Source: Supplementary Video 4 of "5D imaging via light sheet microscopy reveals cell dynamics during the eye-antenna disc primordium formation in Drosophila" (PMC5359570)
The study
The authors film the dorsal head region of living Drosophila embryos, from about stage 13 to 16, and track the cells of the eye-antenna disc primordium (EADP), the precursor of the larval eye-antenna disc.

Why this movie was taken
It relates the reporter expression of individual cells to their place in the primordium. Embryos carry en-GAL4 driving UAS-H2B-RFP (en>RFP, nuclear, shown in cyan) and CD-GFP (green), a reporter of an eye gone enhancer used as EADP marker. The amnioserosa is autofluorescent, and some ventral cells with both reporters belong to the salivary gland. It is a single 3D rendering in a gridded box, from dorsal at the start, with anterior probably left; the viewpoint differs by the end, where only surfaces are shown. Computer-drawn surfaces mark tracked CD-GFP cells, coloured by their position at stage 16: outer (green), anterior-inner (purple), posterior-inner (pink). Stacks were taken every 3 min; the clock starts at 0 min. Grid size is 20 µm in the matching figure, not stated for the movie.

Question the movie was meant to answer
Is there a relation between when a cell starts expressing CD-GFP and where it lies in the primordium?

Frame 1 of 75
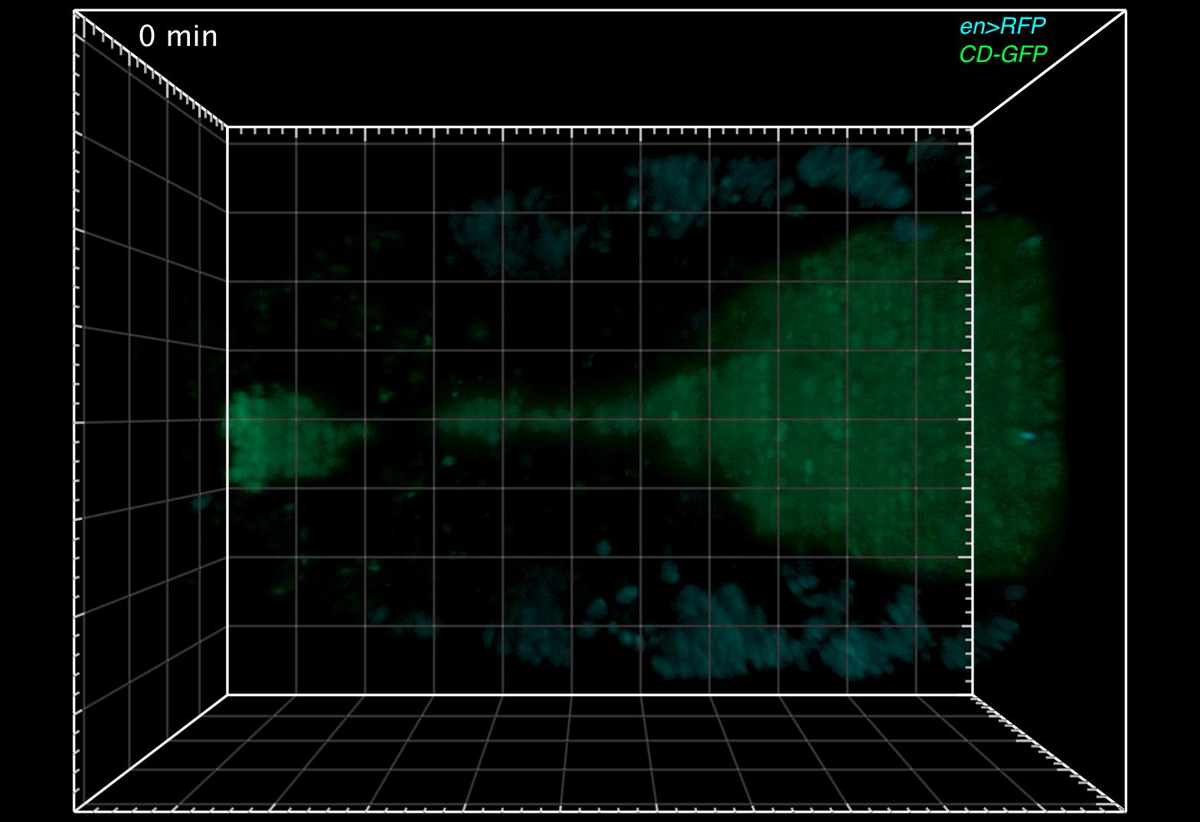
The eye-antenna disc primordium is a pair of small groups of embryonic head ectoderm cells, one on each side, that will give rise to the larval disc and later to the adult eye, antenna and much of the head capsule. Eye gone (eyg) is a Pax transcription factor; in other work it is expressed in the nascent disc during embryogenesis, and strong mutants lack the head structures that the disc makes (PMC3082225). CD-GFP reports activity of one eyg enhancer; GFP has to be made and mature, so its signal lags behind enhancer activation. Engrailed marks posterior compartments, so en>RFP nuclei provide segmental landmarks while head involution and dorsal closure rearrange the tissue. Tracking cells will test whether the time a cell switches on CD-GFP predicts its final place, outer or inner.

At 0 min the primordium is not yet recognisable as a group. Only faint, scattered CD-GFP spots lie on both sides of the anterior midline, some perhaps early expressing cells, and no tracked surfaces are drawn. Dorsal closure is still incomplete: the amnioserosa spreads broadly over the back and tapers into a midline strand toward the head, its signal being autofluorescence rather than enhancer activity. The brighter anterior midline patch is of uncertain origin. En>RFP nuclei form separate clusters along both flanks, consistent with segmental stripes.

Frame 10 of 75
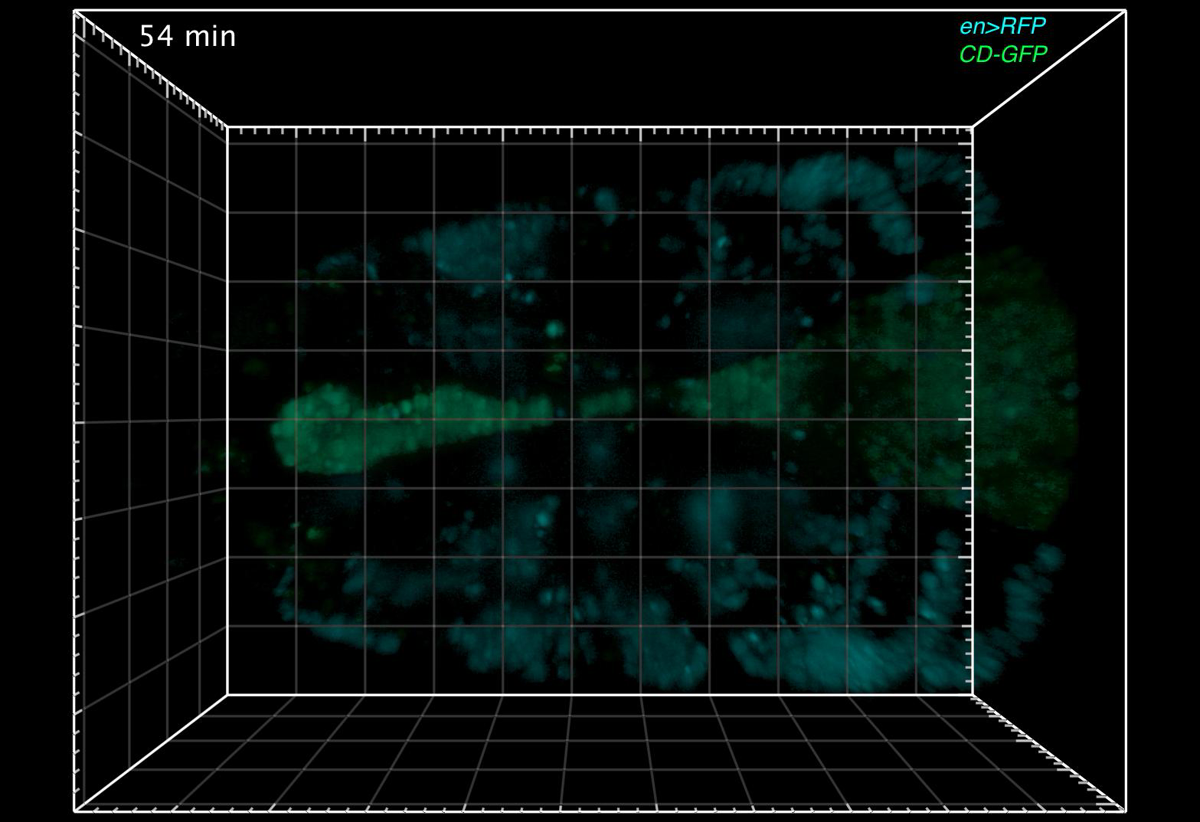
Dorsal closure is advancing: the amnioserosa narrows as the flanking epidermis moves toward the midline, mostly in the first 18 min or so. In other work, apical constriction of amnioserosa cells and an actomyosin cable at the epidermal edge drive this. The sheet then fades patchily, and a dark gap isolates its front wedge, probably because some cells are sinking below the surface or dying. The bright anterior patch lengthens backward and joins the midline strand by about 24 min, which makes an amnioserosa origin more likely; the strand behind it later thins and breaks.

En>RFP nuclei brighten and line up in columns reaching dorsally, as expected if H2B-RFP accumulates while the stripes are carried up with the epidermis. Hazier patches nearer the midline may be deeper cells.

CD-GFP still appears only as sparse spots beside the anterior midline, with no recognisable primordium, so onset order cannot yet be judged.

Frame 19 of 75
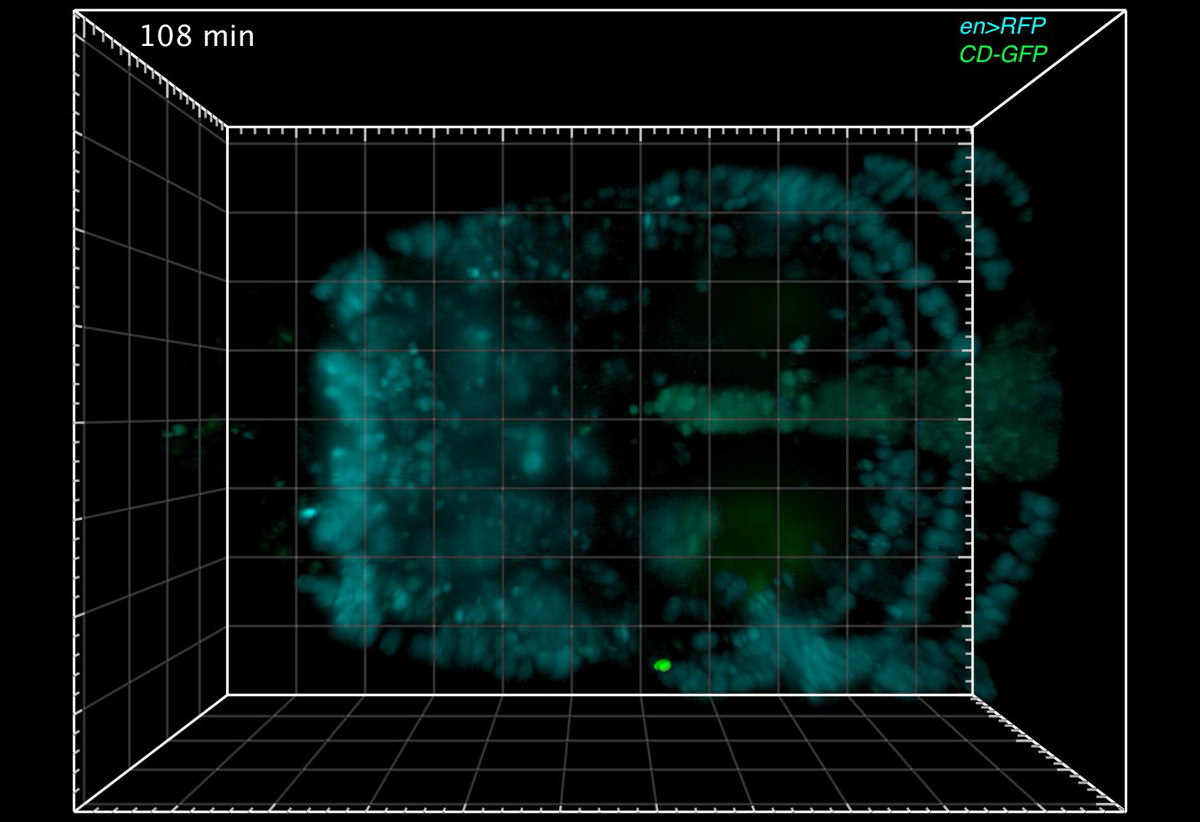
The dorsal head is being cleared of amnioserosa: the sheet withdraws from the anterior midline while en>RFP signal fills the space it leaves. Its bright front end recedes about five grid squares, fastest from about 72 to 102 min. The cluster moves back largely intact as the strand shortens, so active retraction seems likelier than simple covering by epidermis, and some cells may be sinking inward. The rear sheet also narrows. The gap reported earlier closes by about 72 min, so it was probably a stretch lying deep or faint rather than lost cells.

The head en>RFP domains form hazy transverse bands by 90 min, and by 108 min the front one is bright and sharp. They brighten largely in place, so accumulating H2B-RFP probably contributes more than cells moving in. The front band is a head domain whose identity I cannot assign; the segmental stripes rising on the flanks further back are separate from it.

A single compact spot on one flank, present from 78 min, is probably the first tracked CD-GFP surface, drawn as an outer cell; it shifts forward by about half a grid square by 108 min. The deep patch carrying both reporters on that side fits salivary gland. One cell cannot establish an onset order.

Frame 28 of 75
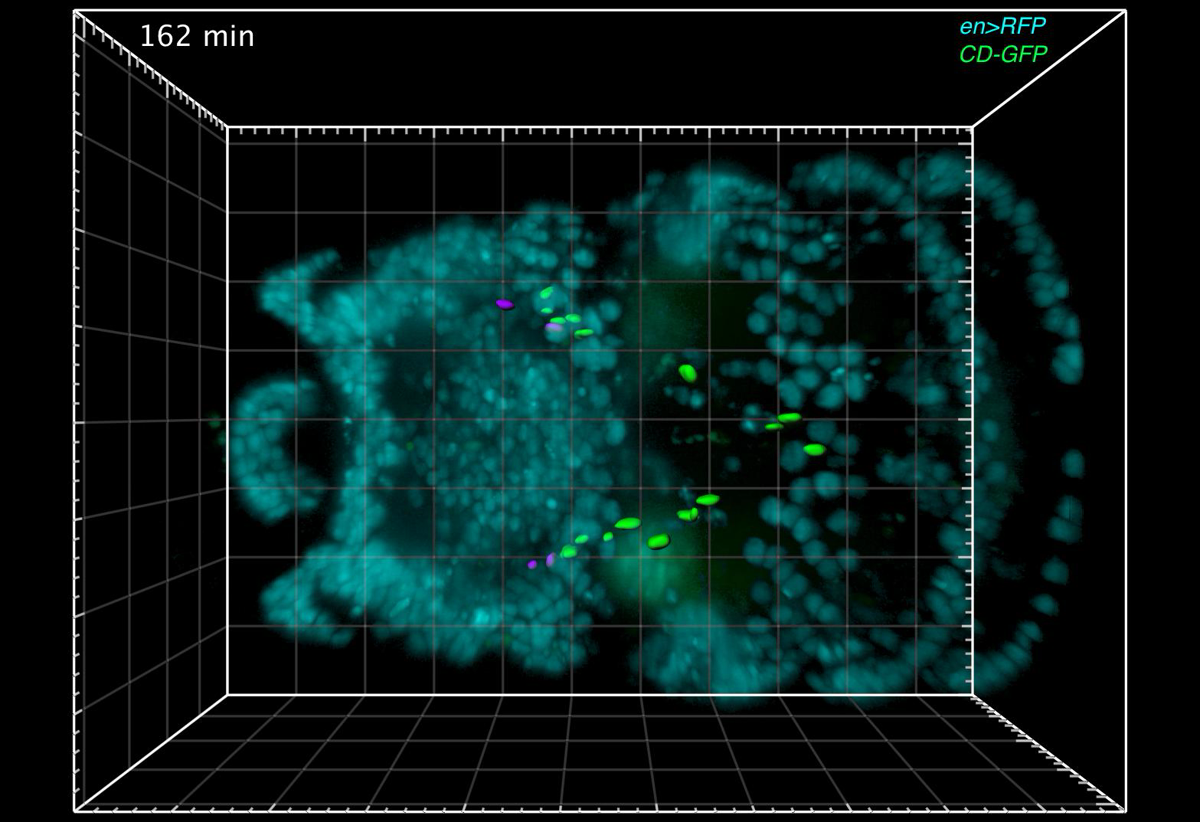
The primordium is switching on the eyg enhancer in more cells on both sides while the dorsal ridge begins to sweep over it, so its internalisation is starting. Tracked CD-GFP cells rise from one to about twenty, with the largest increase after 132 min. They form two oblique rows running from the flanks backward to the midline, one side filling in earlier. Outer cells come first, and an anterior-inner cell is seen by 138 min. No posterior-inner cell is clear yet, which hints at an outer-to-inner order, although GFP maturation and detection delay each appearance.

The first tracked cell moves forward and dorsally, about one and a half grid squares forward by 150 min, and then stalls. Meanwhile the foremost en>RFP arc behind the rows advances about four grid squares between 126 and 162 min, passes the midline CD-GFP cells from about 138 min and reaches the rows' front ends by 162 min, tinting a few tracked cells. A companion recording from the study labels this arc the dorsal ridge and the next the first thoracic stripe (T1), which here still lies behind most of the rows.

The amnioserosa strand withdraws backward and is lost from view by 156 min as flank stripes meet at the midline. En>RFP lobes and a horseshoe-shaped group emerge at the front, presumably as the head is remodelled during involution.

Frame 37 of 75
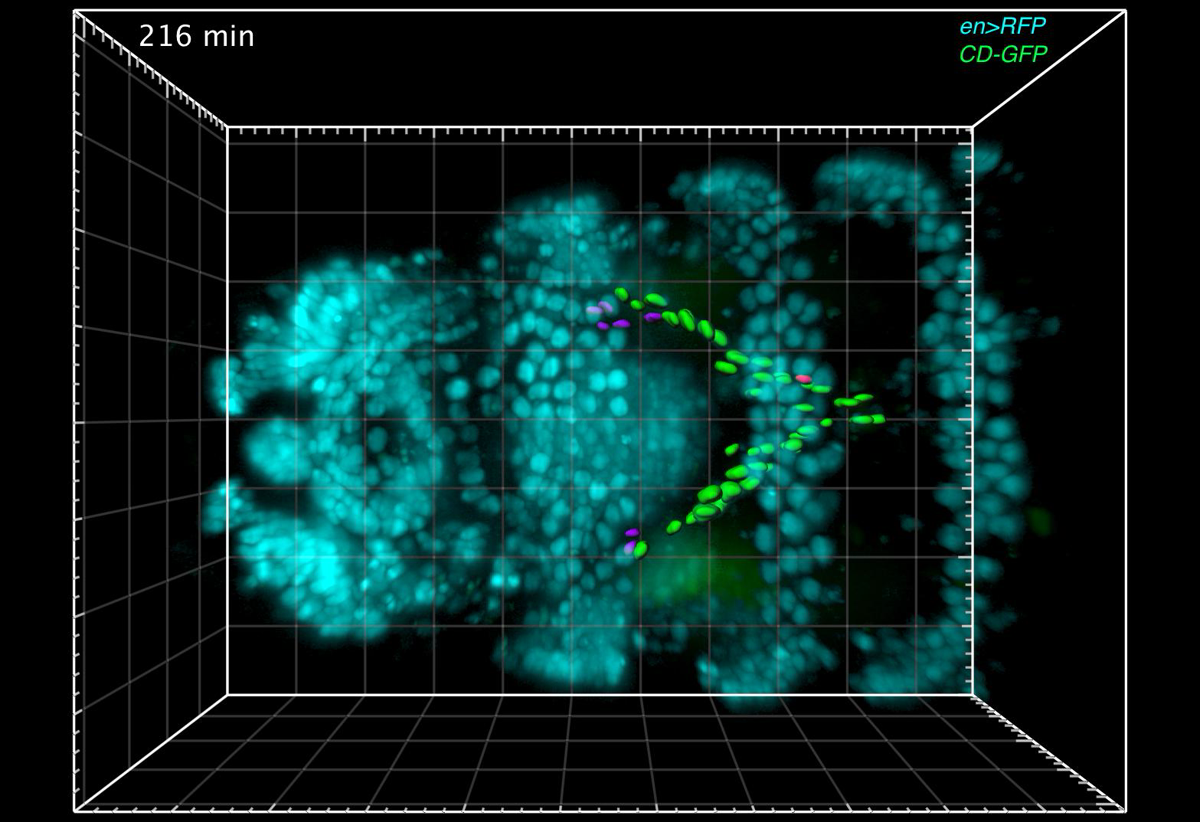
Head involution proceeds: the epidermis slides forward over the head while the primordium beneath moves backward, so it is being carried inward under the dorsal epidermis. The dorsal ridge leaves the rows' front ends by about 174 min and continues toward the head. The en>RFP band behind it, T1 by its order in the companion recording, advances about three grid squares, crosses over the rows around 180 to 204 min, and ends in front as a continuous stripe across the midline. The next band follows over the rows' rear ends. The rows' front ends, which had been stalled, shift back by more than a square. This opposite motion argues against dorsal closure alone carrying the cells. In other work, the dorsal ridge's fold forms the dorsal pouch.

Tracked cells more than double, mostly by 198 min, and the two rows join at the midline into a V by about 204 min. Most additions are outer cells. Anterior-inner cells rise from about four to seven, and a first posterior-inner cell is clear by 210 min, consistent with an outer-first, posterior-inner-last order.

At the front, en>RFP lobes pull back and compact, and the tissue the dorsal ridge has reached forms a ring around a dark gap, possibly the opening of the internalising head.

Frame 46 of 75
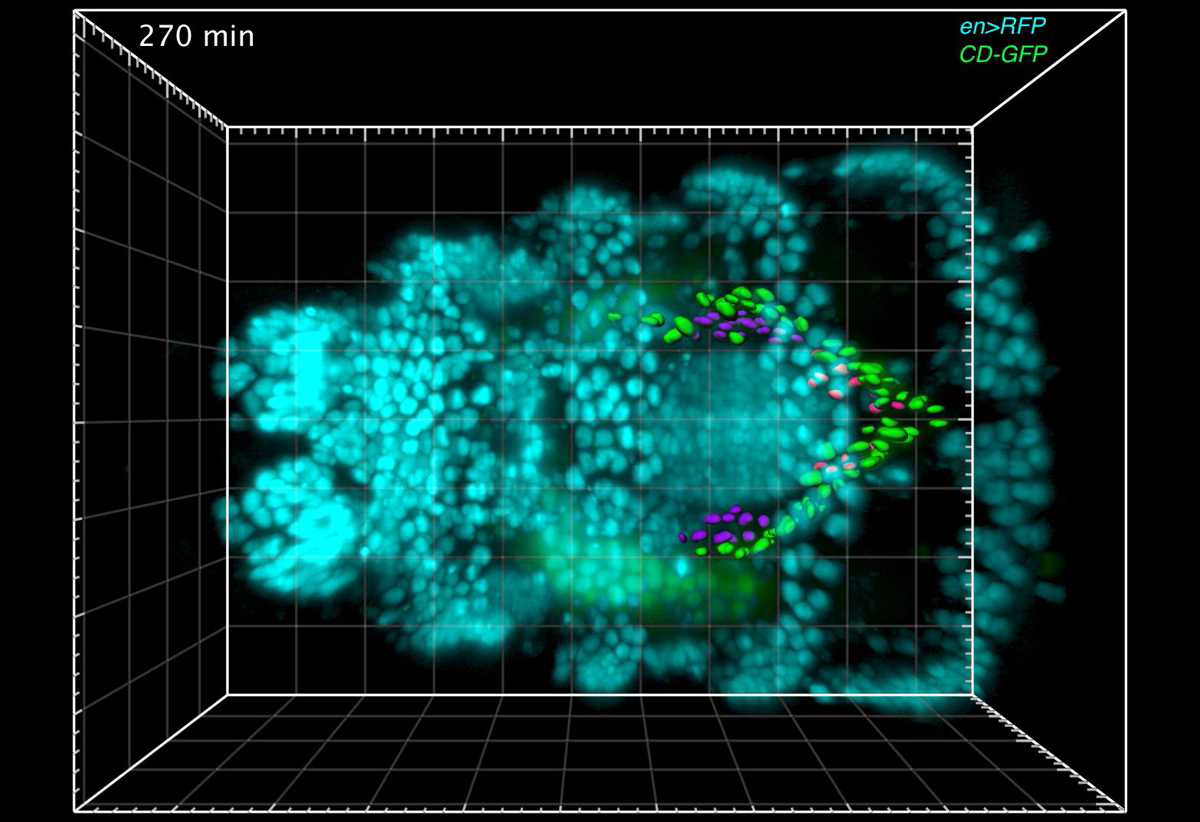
The primordium is filling in on its inner side as it continues to move under the dorsal epidermis. Tracked cells nearly double, and now many of the additions are inner cells. Anterior-inner cells rise from about seven to over twenty, gathering at the front of each arm, and posterior-inner cells go from one to about a dozen beside the midline, most of them after 252 min. This strengthens the anterior-inner before posterior-inner order. Outer cells still join, including a few late ones at the front of one arm, so the outer-first rule is a tendency. Each arm has thickened into a plate, and the V has become rounder.

Head involution keeps its pace: successive en>RFP bands, probably the thoracic stripes, advance two to two and a half grid squares while the primordium's apex shifts back by almost one. The ring at the front shrinks and its gap is covered by about 252 min, with T1 closing up behind it, fitting a dorsal fold closing over the head opening. One of the following bands now crosses the midline over the inner edge of the V. The hazy dome between the arms moves back with them, so it is probably an internal head structure. The presumed salivary gland on one side brightens in CD-GFP.

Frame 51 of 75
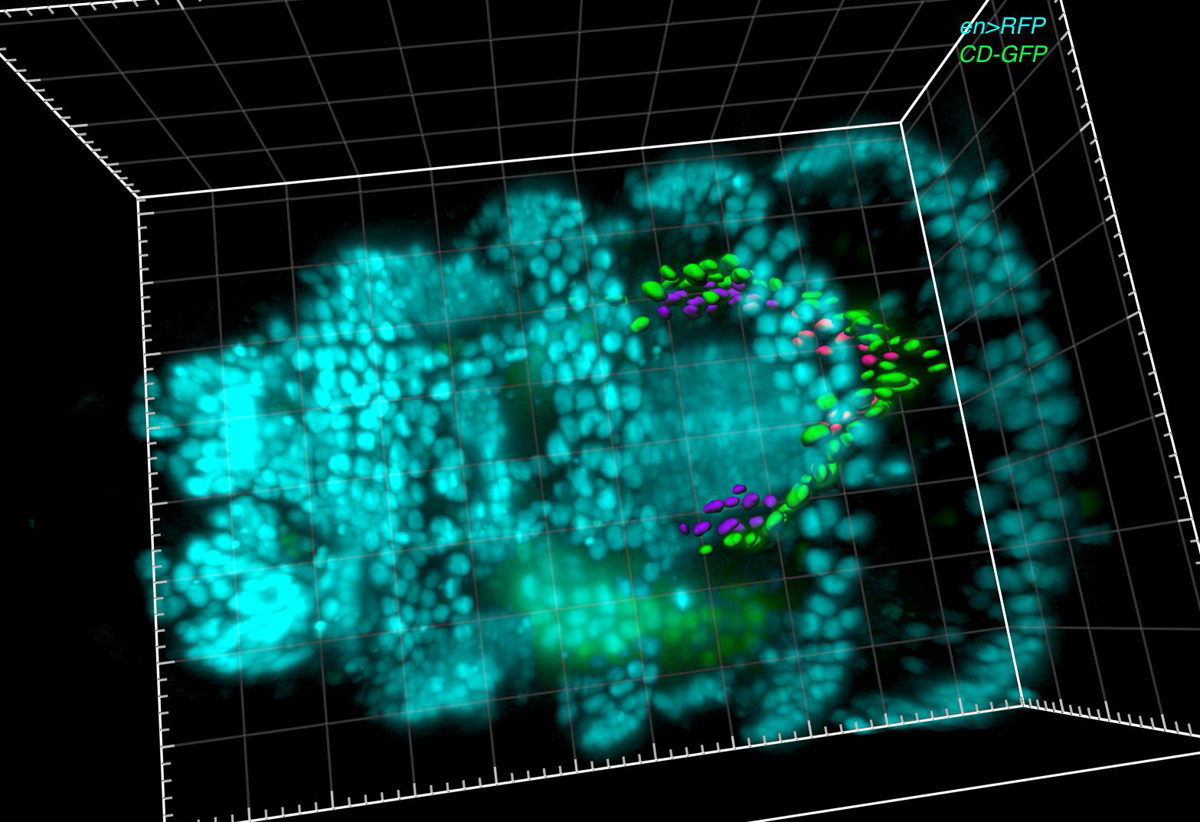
The embryo shows no sign of having developed further: the clock is gone after 270 min, and the en>RFP nuclei and tracked cells keep their arrangement while the viewpoint turns. The movie is probably inspecting one final time point, so shifts between cell groups here reflect their different depths rather than migration, and no new onset of CD-GFP can be inferred.

The turn does help with the anatomy. As the view tilts, the foremost outer cells of one arm disappear behind en>RFP nuclei of the neighbouring band. They have probably not lost expression; they lie deeper than that epidermis, which supports the earlier reading that the forward-moving epidermis has passed over the primordium. Several posterior-inner cells are likewise seen through an arc of en>RFP nuclei at the inner edge of the V. This arc is the midline part of a transverse band that advanced during the timed part, so it probably lies over them or very close to them.

The layout is unchanged: outer cells along the rim and apex, anterior-inner cells in both arms, posterior-inner cells beside the midline.

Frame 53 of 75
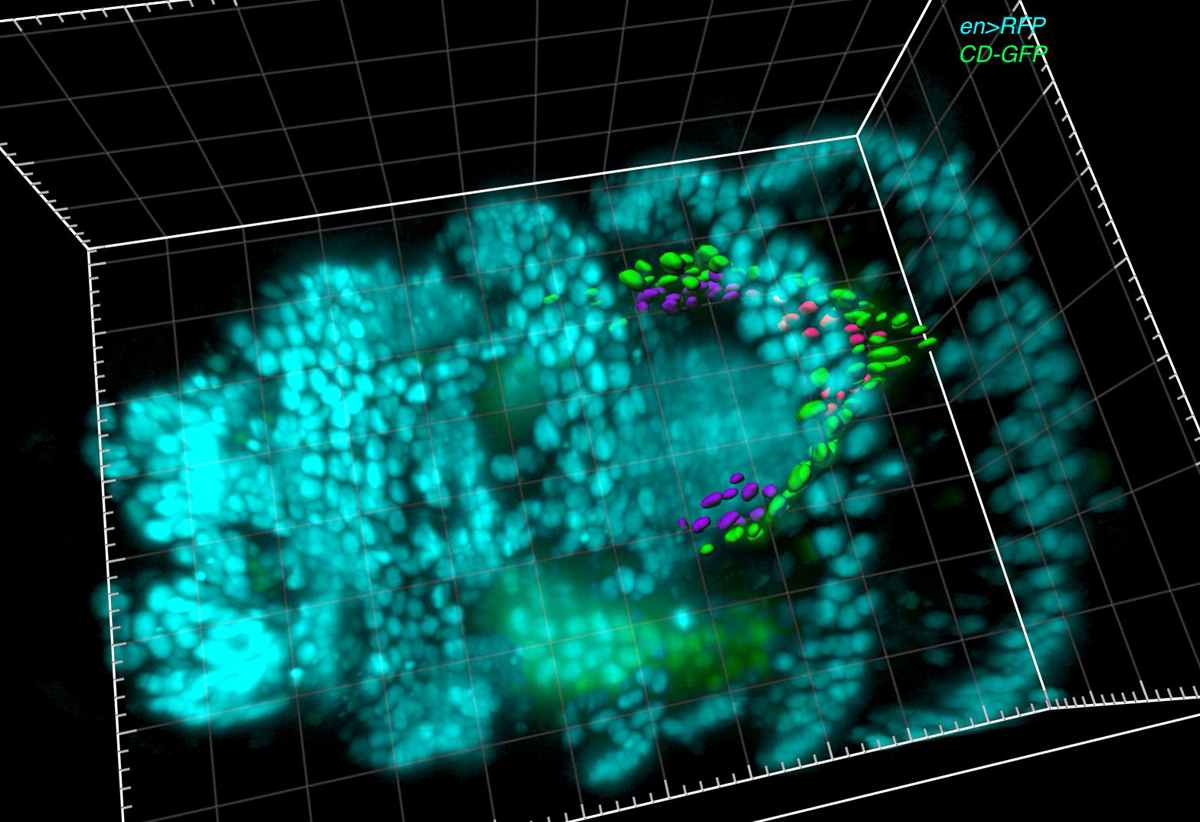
The embryo itself has not visibly changed: with no clock and the same cells in the same arrangement, this is still most likely one final time point seen from a turning viewpoint. No cell can be scored as newly expressing CD-GFP.

The turn does strengthen the depth reading. A few of the foremost outer cells of one arm now show dimly between en>RFP nuclei of the neighbouring band, as expected if they lie beneath that epidermis and keep their expression. The apex of the V, behind the en>RFP arc, stays clear of labelled nuclei, but this does not show that it is exposed: epidermis between the stripes lacks en>RFP and would be invisible here. Several posterior-inner cells are still tinted by arc nuclei, so these two groups stay close in depth.

A diffuse CD-GFP patch shows more clearly through the gap between en>RFP bands. It is deep and untracked, so it could be the salivary gland of the other side coming into view, though its identity is a guess.

